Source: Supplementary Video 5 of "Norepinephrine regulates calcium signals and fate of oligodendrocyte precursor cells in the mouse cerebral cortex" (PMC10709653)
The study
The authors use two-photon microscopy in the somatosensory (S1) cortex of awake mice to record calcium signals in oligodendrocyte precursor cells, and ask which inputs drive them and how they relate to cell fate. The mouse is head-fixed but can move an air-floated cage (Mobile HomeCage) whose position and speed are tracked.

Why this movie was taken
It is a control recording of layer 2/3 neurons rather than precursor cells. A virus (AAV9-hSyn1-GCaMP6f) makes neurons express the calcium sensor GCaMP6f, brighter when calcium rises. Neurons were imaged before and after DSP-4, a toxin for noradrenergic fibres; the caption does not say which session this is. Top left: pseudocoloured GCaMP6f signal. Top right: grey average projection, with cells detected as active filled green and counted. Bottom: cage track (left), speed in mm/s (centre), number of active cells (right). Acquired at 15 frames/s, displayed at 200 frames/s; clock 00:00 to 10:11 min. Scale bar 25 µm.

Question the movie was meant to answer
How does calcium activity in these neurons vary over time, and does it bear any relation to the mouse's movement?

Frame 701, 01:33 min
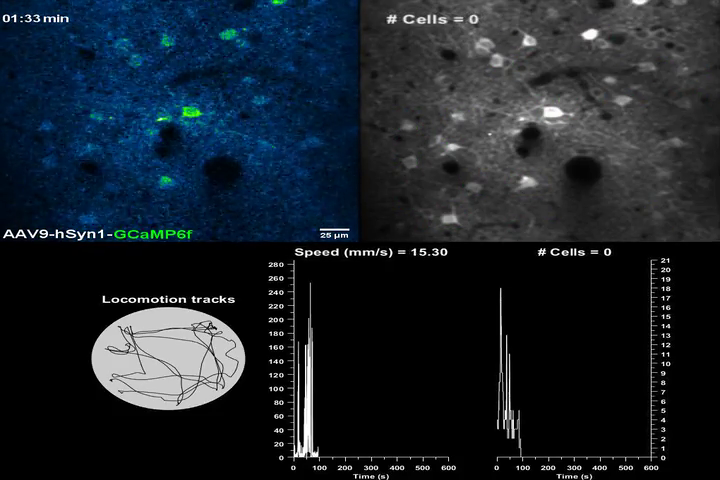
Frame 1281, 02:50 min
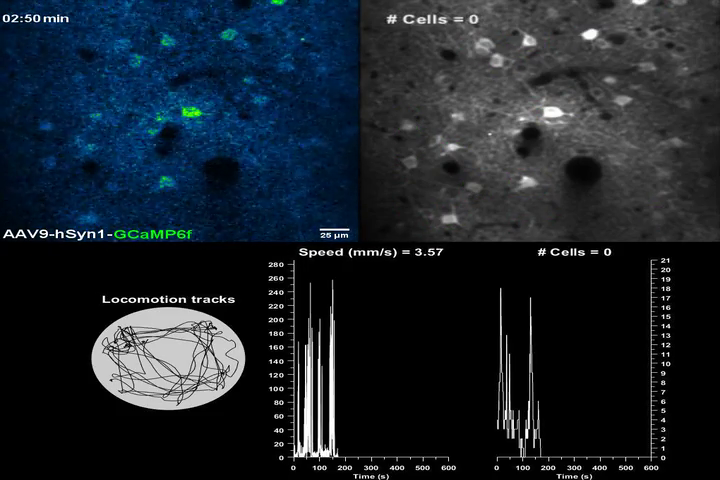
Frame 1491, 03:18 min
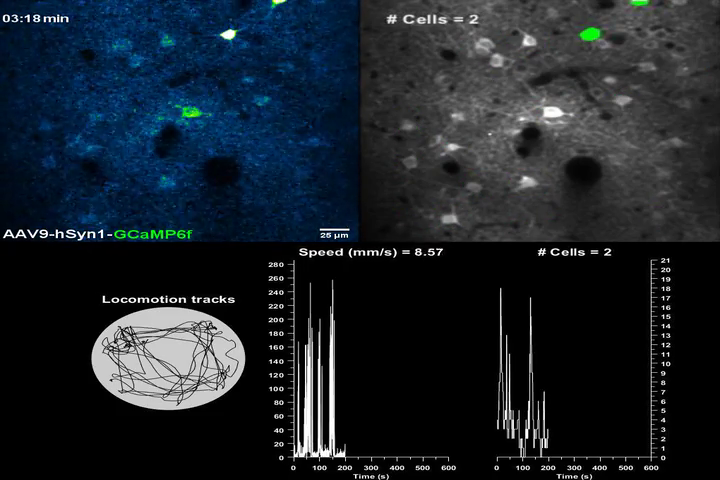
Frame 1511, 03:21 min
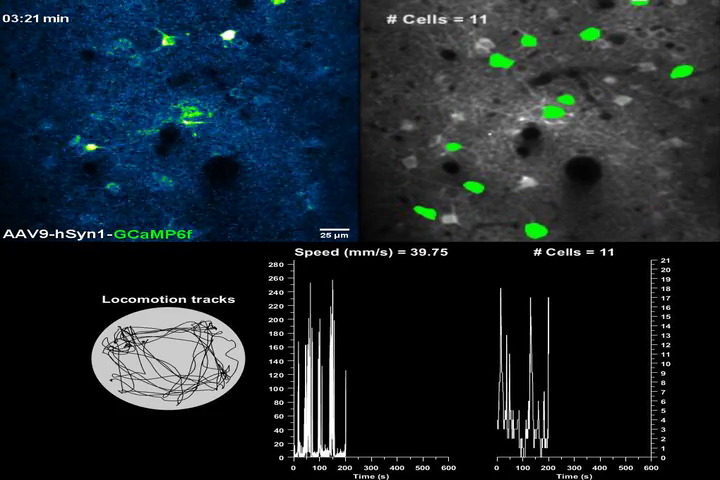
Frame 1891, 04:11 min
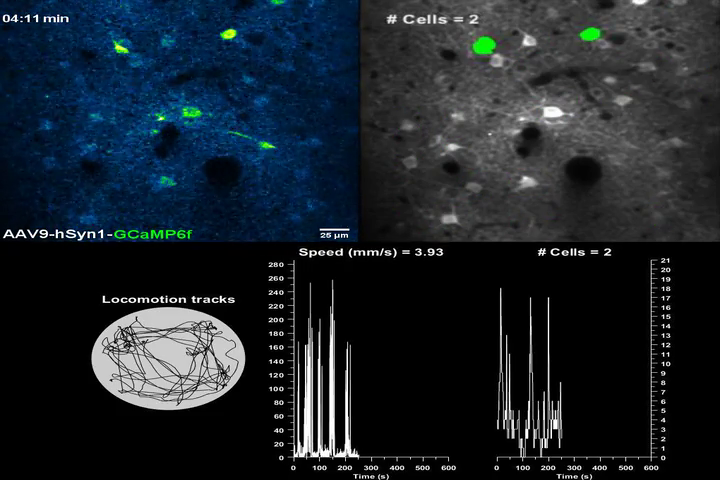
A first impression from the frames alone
A recurring branch system fills with calcium early in several bursts, and its right arm can be bright without the left. The same branches light up at 00:35, 04:08-04:11, 06:57 and 07:23, each time about 1-6 s before scored cells jump, while the adjacent central soma is unscored. Frames 3141, 3148 and 3151 show the order: arching branches, then a web around the central soma, then flaring left somata. A lead of seconds is long for monosynaptic drive, so slow build-up of excitation, a neuromodulatory signal or an out-of-plane cell in the same ensemble are possible (inference). The right arm stands out at 01:27 and 04:11, brightest at its tip, with little on the left; this could be branch-specific dendritic calcium, two separate neurons, or faster decay on the left. The link is not obligatory: at 01:27 the count then falls to zero, and one arm flashes at about 08:11 without a large burst.

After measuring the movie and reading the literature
Branch pair probably one uncounted nerve cell
In one recording, two glowing branches lit up together at all ten events and probably belong to one nerve cell that was never scored; only four of the ten events came shortly before a population burst, which is too few to show that they announce bursts.

Two things could not be tested: whether the branches are physically joined, and firing order below one second, because every eighth frame was available. Everything here is one field and ten events.

The branches are real. The right arm brightens ten times in ten minutes. A map of everything varying with its bright tip shows a soma-sized triangle with a main process, side twigs and, further left, the second arm. It lies outside the 21 scored regions, which were traced by hand around cell bodies on the average image.

The arms are not independent. The left rises at ten of ten right-arm onsets; time shifts give fewer than one on average, and neighbouring lines none to two. Sizes covary (rho 0.70). The cited exceptions are weak or late: at 01:27 the left arm is faint but present, and 04:11 is the tail of an event in which both arms rose three seconds earlier. The left arm halves in one second while the tip hardly changes, as expected of a thin dendrite and its soma. The central spot is another source. I infer one neuron. Against certainty, 45 µm of the path shows no bridge, and one pair of separate scored cells coincides at eight of nine onsets.

The lead over bursts is weak. Four of ten events precede a burst by 1-6 samples (p = 0.017, window chosen afterwards), eight of twelve bursts have no such event, and three events follow a burst onset. No scored cell does better, but correcting for the 17 sources tested gives about 0.29.

The movie's speed trace also appears stretched about 1.1-fold against Supplementary Fig. 6e, while calcium timing agrees. A calcium-only scan prefers nearly the same correction, matched by none of 200 shifted controls. With the figure's timing, eleven of twelve bursts and seven of ten branch events fall near movement, against four and one as drawn. With the calcium-only correction the branch result is six of ten and not significant (p = 0.12). Matching for movement weakens precedence to p = 0.065-0.11, though it is 0.036 with speed as drawn. Shared movement or whisker drive is thus favoured, not shown; it is known for layer 2/3 barrel cortex. Anchors were read by eye, and I cannot prove which speed trace is right.

Strongly shared calcium across branches of one neuron is already described in layer 5. What remains is one further example.

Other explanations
1. Two tightly synchronised neurons, about 23%. For: unseen bridge, faster left decay, and one pair of scored cells coincides at 8 of 9 onsets. Against: 10 of 10 including events outside bursts, covarying size, no left soma found (left arm correlates at most 0.22 with any scored cell).
2. Independent branch-specific events, about 5%. For: the left:right ratio varies (3.4:11.5 to 21.8:21.1). Against: left rises at 10 of 10; no clean left-only event.
3. Early member of the burst ensemble, about 15%. For: 4 of 10, p = 0.017; none of the 16 scored cells with at least 4 onsets has p below 0.14. Against: multiplied by the 17 sources tested this is about 0.29; 8 of 12 bursts lack it; 3 of 10 events follow a burst onset; weaker after movement matching.
4. Slow neuromodulatory build-up, under 5%: not tested; nothing measured supports it.
5. Motion, focus or neuropil artefact for the branches, under 5%: shifted-path controls give 0-2 of 10. Neuropil did contaminate the uncorrected left arm in bursts.

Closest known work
Nearest: PMC6974354 (opened, passages), awake mouse V1 layer 5: branches of one neuron correlate about 0.92-0.96, another neuron's branch 0.13; branch-specific events rare and small. Same logic; differs in layer, area, known morphology, and our r is lower (0.70). What is left as new: only one more example, in an L2/3 S1 cell of unproven continuity.
PMC6565743 (opened, passages): about 30% of L2/3 and L5 barrel cortex neurons show run-onset responses; fits shared drive, no dendrites.
PMC9640570 (opened, passages): hippocampal PV+ dendrites with global and local modes; these events resemble the global mode, different cell and region.
PMC7862716 (opened, passages): single neurons join avalanches selectively (monkey, rat slice); no leader test seen.
PMC3704672 (not opened, opening only): burst leaders in cultures.

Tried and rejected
Uncorrected left arm: web signal leaks in during bursts, so local background was subtracted. Spot as soma of the left arm and a scored left cell as parent (at most r = 0.22): rejected. Branch events at rest (1 of 10 near movement as drawn, low-tail p = 0.07): dropped because the speed panel appears stretched. After events the scored-cell count shows no excess (p = 0.28), mean scored-cell signal p = 0.059, web p = 0.028 and web onsets follow 3 of 10 events, p = 0.048; none corrected. Speed digit reading first failed on 4s, repaired and checked on known frames; 8 had no template, so that digit may be misread.

